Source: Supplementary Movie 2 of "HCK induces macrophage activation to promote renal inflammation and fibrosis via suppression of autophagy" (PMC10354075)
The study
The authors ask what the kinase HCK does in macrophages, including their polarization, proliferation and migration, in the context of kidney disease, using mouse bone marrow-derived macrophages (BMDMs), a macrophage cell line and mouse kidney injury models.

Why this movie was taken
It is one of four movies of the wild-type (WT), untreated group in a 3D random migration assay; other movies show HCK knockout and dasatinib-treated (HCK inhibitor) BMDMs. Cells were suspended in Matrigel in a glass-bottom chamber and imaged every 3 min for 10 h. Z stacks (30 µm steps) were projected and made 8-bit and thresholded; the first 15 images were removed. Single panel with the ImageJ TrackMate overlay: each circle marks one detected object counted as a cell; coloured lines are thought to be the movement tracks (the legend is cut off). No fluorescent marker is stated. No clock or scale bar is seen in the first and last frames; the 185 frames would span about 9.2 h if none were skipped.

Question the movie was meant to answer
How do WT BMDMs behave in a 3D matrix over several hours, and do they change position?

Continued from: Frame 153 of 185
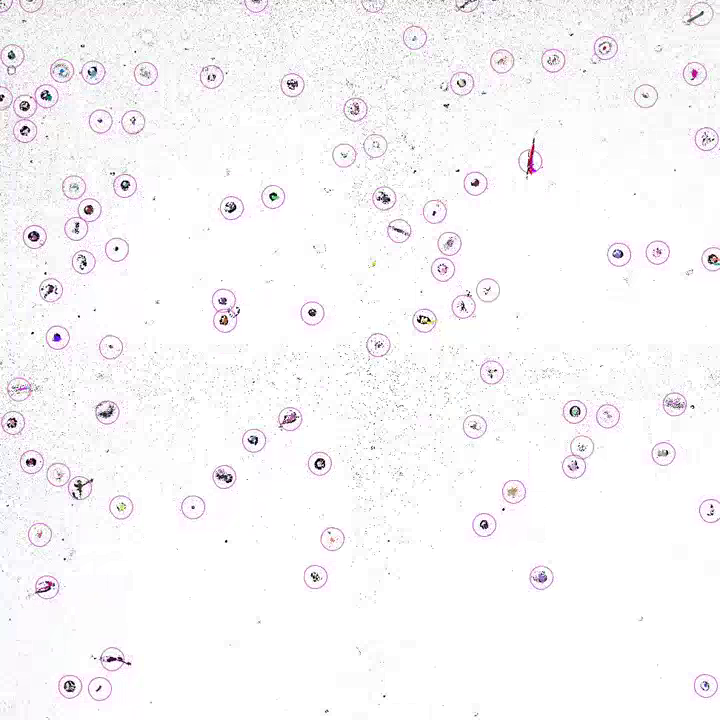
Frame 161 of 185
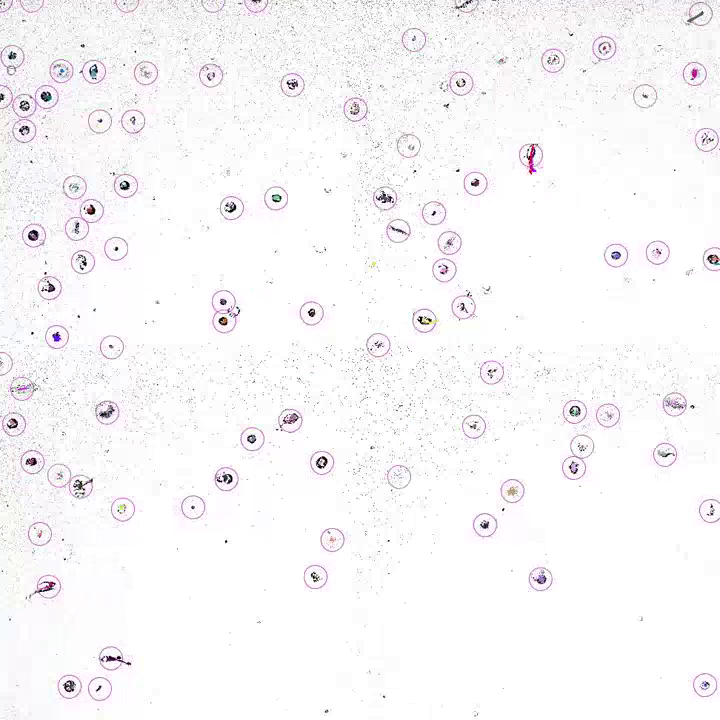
At about eight hours, the upper-right long-track macrophage withdraws its process again, but this time its body ends up farther forward. Its upward process persists for roughly 15 minutes, then disappears within about nine, while the detected centre rises by about three quarters of a body width and the fine lower projection is lost. The body is now compact near the upper part of its line, with the foot of the line empty. Actomyosin contraction pulling the rear toward a briefly anchored front would fit; a focus change could contribute.

The lower-left long-track macrophage holds its position and stays drawn out along its path, so it has paused without losing its direction. The wedge-shaped macrophage near the lower-left edge sends a thin process outward, roughly a body width beyond its pointed end, while its body does not advance: it is probably probing ahead before any traction.

The newly elongated macrophage left of centre rounds up, then shows a short process on the same side. A cell toward the right edge changes from compact to a curved, drawn-out outline late on, too recently to call polarization. The touching pair and most others remain confined.

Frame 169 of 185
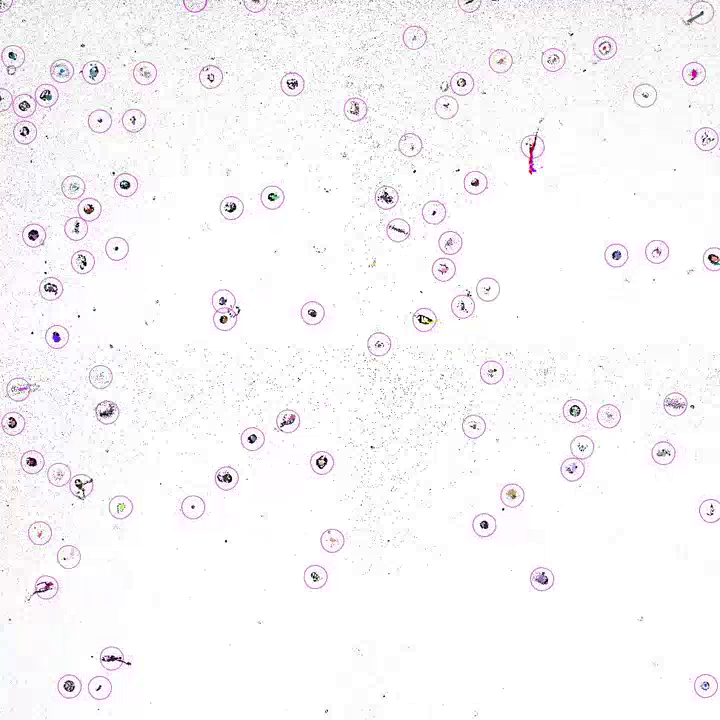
A little under eight and a half hours in, the upper-right long-track macrophage reaches upward again from a more advanced position. It stays compact for roughly the first 10 minutes, then a thin process appears and lengthens over the rest of the interval, while its detected centre rises by about two thirds of a body width. The lower part of its line is clear, so body and front have both moved up, though stretching adds to the shift. Repeated extension along the same axis suggests a lasting polarity, or a path of least resistance in the gel; actin polymerization probably drives each reach.

The lower-left long-track macrophage stays elongated but does not advance. The polarized macrophage near the lower-left edge keeps its outward process and only begins to shift that way. The macrophage left of centre that had been probing toward its lower left now elongates again and moves that way by about a third of a body width, so its probing has begun to carry the body.

The curved cell near the right edge returns to a compact, speckled outline, weakening the case for polarization there. A tracked cell left of centre, above the touching pair, shifts slightly left. The pair and most others remain confined, and newly circled faint objects again reflect unstable detection.

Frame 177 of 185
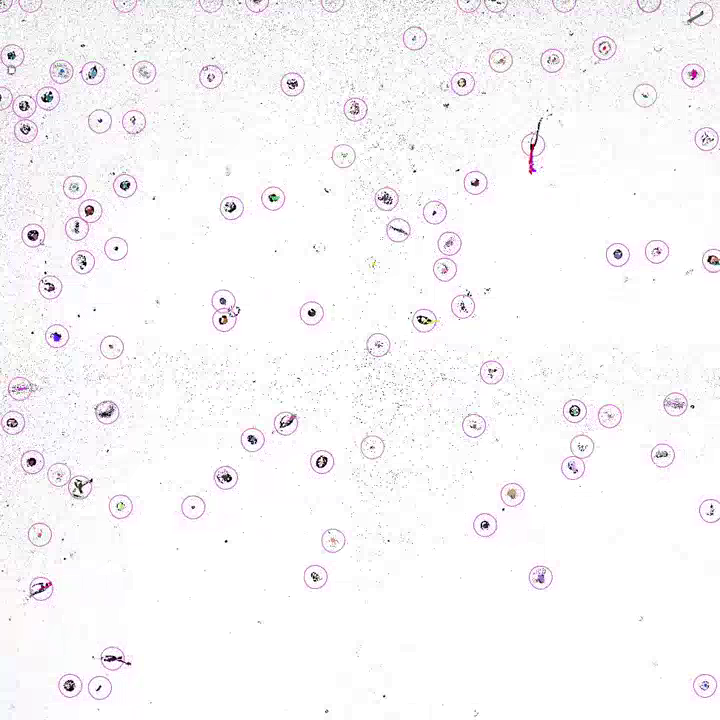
At nearly nine hours, the polarized macrophage near the lower-left edge moves, with its body catching up to its front. Its outward process was already out; now the detected centre shifts toward it by about half a body width, most of it within some 15 minutes, and the inner end of the cell clears part of its drawn path. A held front followed by an advancing rear is what adhesive migration should look like, probably with actomyosin pulling against matrix contacts, though the contacts themselves are not visible.

The lower-left long-track macrophage nearby stays elongated along its path but makes no net advance, so its pause continues. That neighbours behave differently argues against the gel carrying both.

The upper-right long-track macrophage makes its upward process thicker and more continuous, but its centre barely rises, so for now it is reaching without the body following.

The macrophage left of centre that had probed toward its lower left stays elongated and shifts slightly further that way. The touching pair and most others remain confined.

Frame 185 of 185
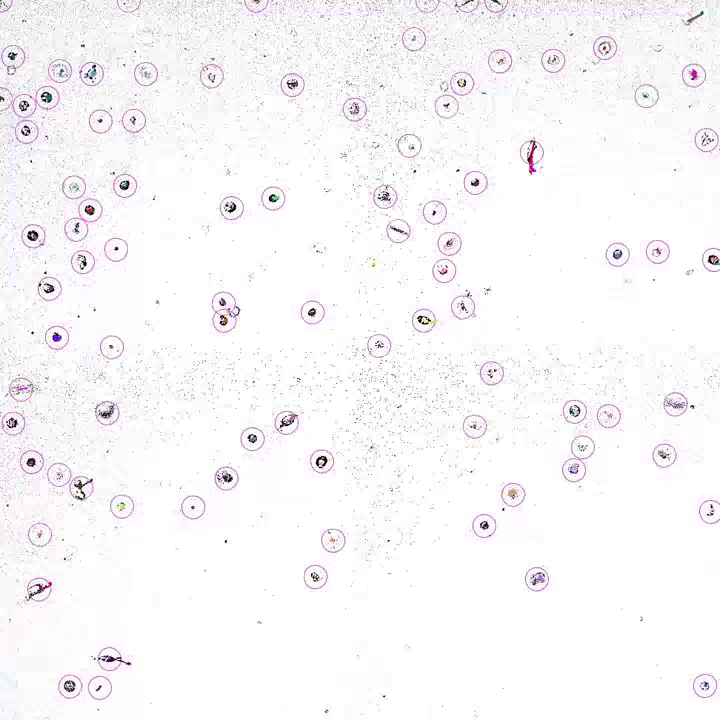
The upper-right long-track macrophage pulls its process back once more, so even the thicker, more continuous extension did not secure lasting traction. The process stays out for about 15 minutes, then shortens to nothing within roughly the last ten, while the detected centre slips back down the line by about three quarters of a body width. This is its third such withdrawal, following the others by about one and a half to two hours each. Loss of a front adhesion followed by actomyosin contraction would fit, although focus could contribute.

The polarized macrophage near the lower-left edge keeps the ground it just gained but adds little. The lower-left long-track macrophage stays elongated and shifts outward only slightly, within its recent jitter; it ends nearly two body widths from its start. The macrophage left of centre stays elongated but gains no further ground. The irregular lower-right macrophage shifts slightly left, within its usual reshaping.

Over about nine hours, then, these wild-type macrophages mostly reshape in place, and a few move intermittently: some slowly outward, one back and forth along a single line. This movie alone cannot show whether HCK supports that movement, and depth travel would be missed.

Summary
A macrophage in Matrigel must push actin-driven protrusions into the mesh, grip it or squeeze through its pores, then bring its rear forward. Nearly all these wild-type cells stayed compact and in place for nine hours, with small, often reversible shifts. The elongated central cell moved earliest: from the first hours its left end crept forward while its right end lagged, until at about 7.3 h the rear drew in within some ten minutes. It ended more than a body width away. The lower-left long-track macrophage sat still until about 4.1 h, then migrated outward until about 7 h, became drawn out, sent a lobe backward and stalled, ending nearly two body widths away. A macrophage near the lower-left edge opened and became polarized after about 4.7 h, extended a process by 8 h, and then brought its body after it, ending about a body width away; one left of centre moved slightly less.

The upper-right long-track cell behaved differently. It rose from about 3.3 h, then shuttled along one line by one to two body widths at a time, with withdrawals near 5.4, 7.1 and 9.1 h. Adhesion, contraction and matrix digestion were not visible.

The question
The movie answers this partly. Most wild-type BMDMs survey their surroundings in place, while about four of nearly 80 continuously followed objects change position by about a body width or more. Frames 1 and 51 show the early confinement; frames 94, 126 and 141 the lower-left long-track cell advancing; frames 112, 161 and 185 the lower-left-edge cell polarizing and moving; frames 112, 126 and 153 the upper-right cell shuttling. Bulk gel drift is under a tenth of a body width. Speeds cannot be given without a scale bar, depth movement is lost, and some faint detections may not be cells. Measured alike, roughly 4 to 11% of objects moved about a body width in three wild-type movies, 6 to 7% in two knockout movies and 4% in one dasatinib movie, too close and too few to show here what HCK contributes.

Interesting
First, the clearest slow movers were elongated, with a front that advanced before the rear. In other work macrophages in dense matrix move in an elongated, protease-dependent mode that is reduced without HCK, while the rounded mode is not (PMC4594015). I am fairly sure of the shape, but not of the mode. Live actin imaging with fluorogenic collagen IV, with and without protease inhibitors, would test it.

Second, the upper-right macrophage could cross in about ten minutes a distance that took the lower-left one about three hours, and it kept to one line. A path already opened, or a natural channel, could explain this. I am fairly sure of the repetition, and moderately sure that the whole body moved, because the foot of the line emptied; focus could still play a part. Finer z-stacks with a membrane label and matrix reflection imaging could separate these.

Third, the slow movers here went broadly leftward. The other two wild-type movies had movers going both ways, so chance or uneven gel is more likely than a cue common to the assay, but my confidence is low. Directional statistics across replicate wells, some with the chamber rotated, would test it.

